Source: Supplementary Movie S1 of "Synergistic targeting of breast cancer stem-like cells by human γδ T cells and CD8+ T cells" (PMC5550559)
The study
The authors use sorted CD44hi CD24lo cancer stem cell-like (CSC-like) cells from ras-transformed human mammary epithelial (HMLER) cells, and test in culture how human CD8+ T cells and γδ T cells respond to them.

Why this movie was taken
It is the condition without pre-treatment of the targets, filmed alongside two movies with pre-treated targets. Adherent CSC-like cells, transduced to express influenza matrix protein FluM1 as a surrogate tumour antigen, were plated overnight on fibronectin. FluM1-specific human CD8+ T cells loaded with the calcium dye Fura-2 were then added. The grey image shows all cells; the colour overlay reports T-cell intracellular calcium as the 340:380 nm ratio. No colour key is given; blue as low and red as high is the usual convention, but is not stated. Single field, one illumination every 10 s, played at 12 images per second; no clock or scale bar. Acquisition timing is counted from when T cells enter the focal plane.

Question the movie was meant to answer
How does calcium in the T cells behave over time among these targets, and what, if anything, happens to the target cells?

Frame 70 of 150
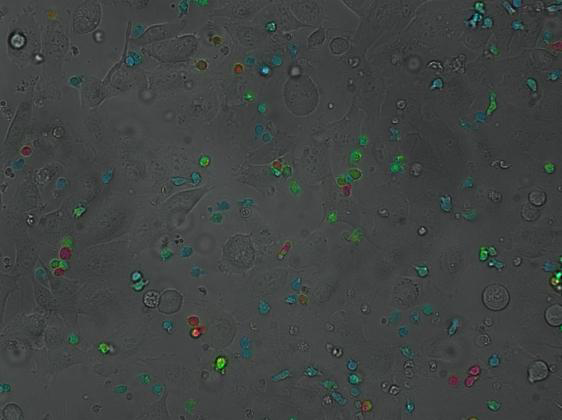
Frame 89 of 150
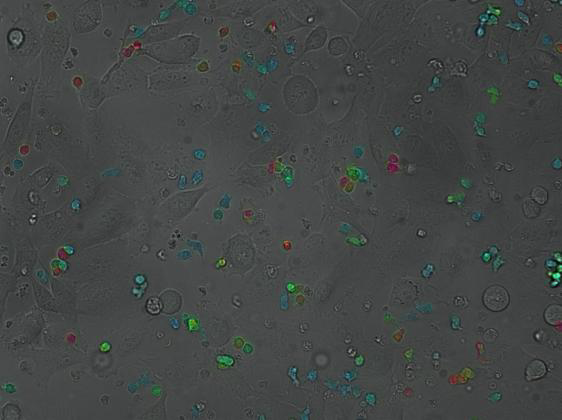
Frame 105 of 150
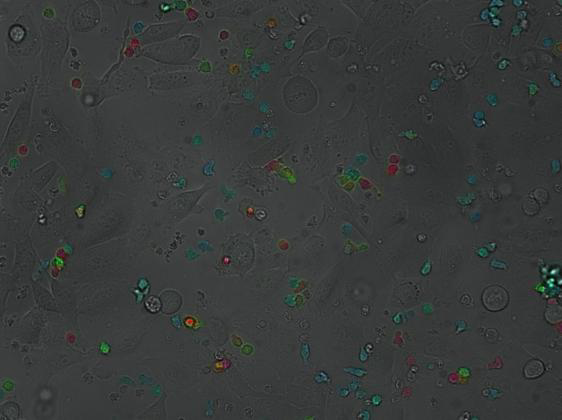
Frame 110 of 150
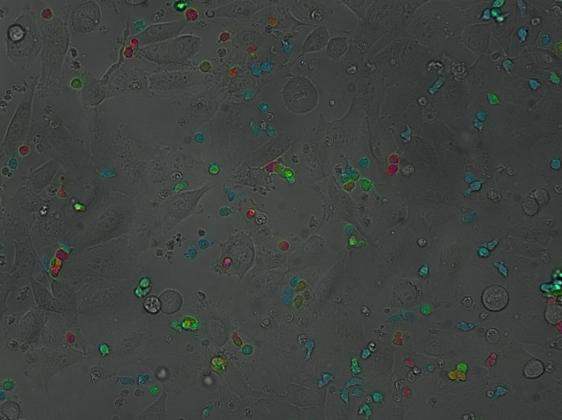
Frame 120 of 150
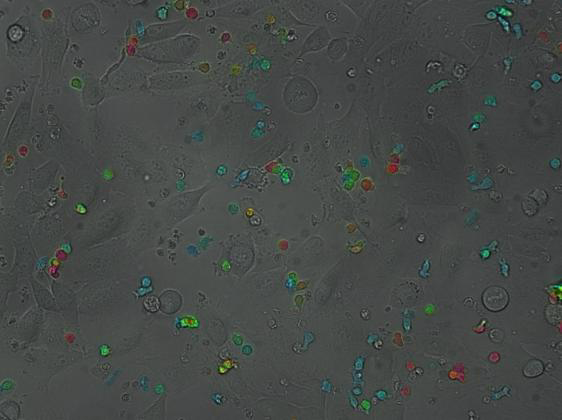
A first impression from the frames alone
Minutes of sustained calcium at one contact precede local retraction and beading of the target. Frames: a T cell at the edge of a smooth thin target is mostly raised for several minutes. The target roughens first on the margin facing the T cells (about 96-105), its beaded area grows through 110, and it rounds by 120. Intact targets do not change over the same frames. Established knowledge: perforin and granzyme delivery can cause blebbing and rounding. Inference: a delayed, contact-polarised hit. The delay of about six minutes could reflect weak triggering, several sublethal hits, or slow apoptosis after an early hit; the movie cannot separate these.

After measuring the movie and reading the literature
Touched tumour cell shrinks and beads minutes later
One untreated tumour cell beaded and shrank some minutes after calcium rose in killer T cells at its edge, which looks like ordinary T-cell killing; damage began on the T-cell side in only this one of five deaths with a T cell to compare, and most long-lasting high-calcium contacts caused no visible death.

What is missing comes first. No movie lacks T cells or antigen, and no death or degranulation marker was used, so cause and mechanism are untested. The one test of association I could run fell short: red T-cell signal before beading was high against random places in 4 of 6 deaths, at chance in one and absent in one, combined p 0.07.

The event itself, one cell, is real. A thin spread target is smooth until about frame 96, then beads line its lower-right free edge, ring it by about 106-112, and it is compact by 115-120. Drift and focus do not explain it. Two of three intact control areas stayed flat; the third crossed one threshold late, at 117.

Calcium at the corner is raised for the group, not for a followed cell: red at 13-18, again at 57-70, unbroken from 81. The delay is 14, 7 or 3 minutes by choice of start. Red as high is the usual convention and suits Fig 5e, where pretreated fields have the higher ratio.

Facing-first beading holds here by half-rise, 99-101 against 110, but strict thresholds do not detect a facing onset in most versions. Of five deaths with a T cell to compare, only this one shows it clearly. In S2 (128,72) the frames show the far edge beading first though a debris-spoiled score says otherwise; S2 (118,20) and the second S1 death give conflicting measures; S2 (325,315) starts far from a green T cell. An S3 target beads with no red cell nearby. The first reader's refuting condition is therefore met at least in some other cells, not in this one.

Long calcium does not predict death in this movie. Of six places red for over 75% of frames 60-150, one is this death, one has a neighbour beading at the end, and four show no visible death nearby. That fits poor killing of untreated targets, within a 25-minute view.

The paper captions killing and plots field-mean calcium; it does not analyse this cell. The nearest paper opened, PMC3923750, has Fura-2-loaded human CD8 cells and about 15 minutes to blebbing; PMC8410835 has 6-16 minute lags and summed hits. What is left as new is a side order in one cell.

Verdict: probably (0.65) an ordinary T-cell kill. Weak triggering, several hits and slow apoptosis cannot be told apart. Contact-polarised damage is not supported beyond one cell.

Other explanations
(1) Contact-polarised damage. For: this cell, half-rise 99-101 facing, 110 opposite, though the rms half-rise gap is 107 to 110 and strict onset is absent. Against: 1 of 5. S2 (128,72) beads first at its far left and top edge, but its half-plane score was spoiled by debris and nominally gave facing 98-102 with no far onset; S2 (118,20) far 47 and facing 52 in dark share, far 56 and facing 52 in rms; S2 (325,315) far 122, facing 126-128, with a green T cell only; S1 (345,206) half-rise far 121, facing 124-127, while its strict onset was tied at 127 (dark) or facing 124 before far 141 (rms). So the scores are mixed, not a clean reversal. Probability 0.15. (2) Spontaneous or light-induced death. For: S3 (55,88), no red nearby; enrichment not significant. Against: intact areas under the same light. Probability 0.3. (3) Summed sublethal hits by 2-4 T cells: allowed by intermittent calcium, no hit readout; 0.3, overlaps with the best explanation, as does slow apoptosis after one hit. (4) Drift, focus or compression: below 0.03.

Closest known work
Nearest: PMC3923750 (opened): human CD8 clones, Fura-2, calcium rise on arrest, persisting after target death, 14.5 +/- 4.6 min contact to blebbing. Same: sequence and time scale. Differs: CD4 T-cell targets in collagen. Left as new: only a side-of-cell order in one adherent target, not repeated. PMC8410835 (opened): lag to first perforin event 6-16 min, summed hits in solid tumour cells. PMC7681101 (opened): target calcium about 40 min before caspase-3. PMC4011687 (opened): adherent keratinocytes, blebbing after caspase, mean 21 h. PMC2791175 (abstract only): T-cell signal strength and granule polarisation.

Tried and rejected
Hue-median calcium trace: lost dark red, mixed neighbours, and a check's coverage column was wrong; replaced by red-pixel counts. Automated texture maps: 43-58 patches per movie, many debris or T cells; used only to pick cells to view. Half-plane scores for S2 (128,72) and S3 (55,88) spoiled by debris. Strict onset in the facing sector mostly failed; half-rise used. Enrichment test came out at p 0.07. Rate of beading without T cells: cannot be measured here.

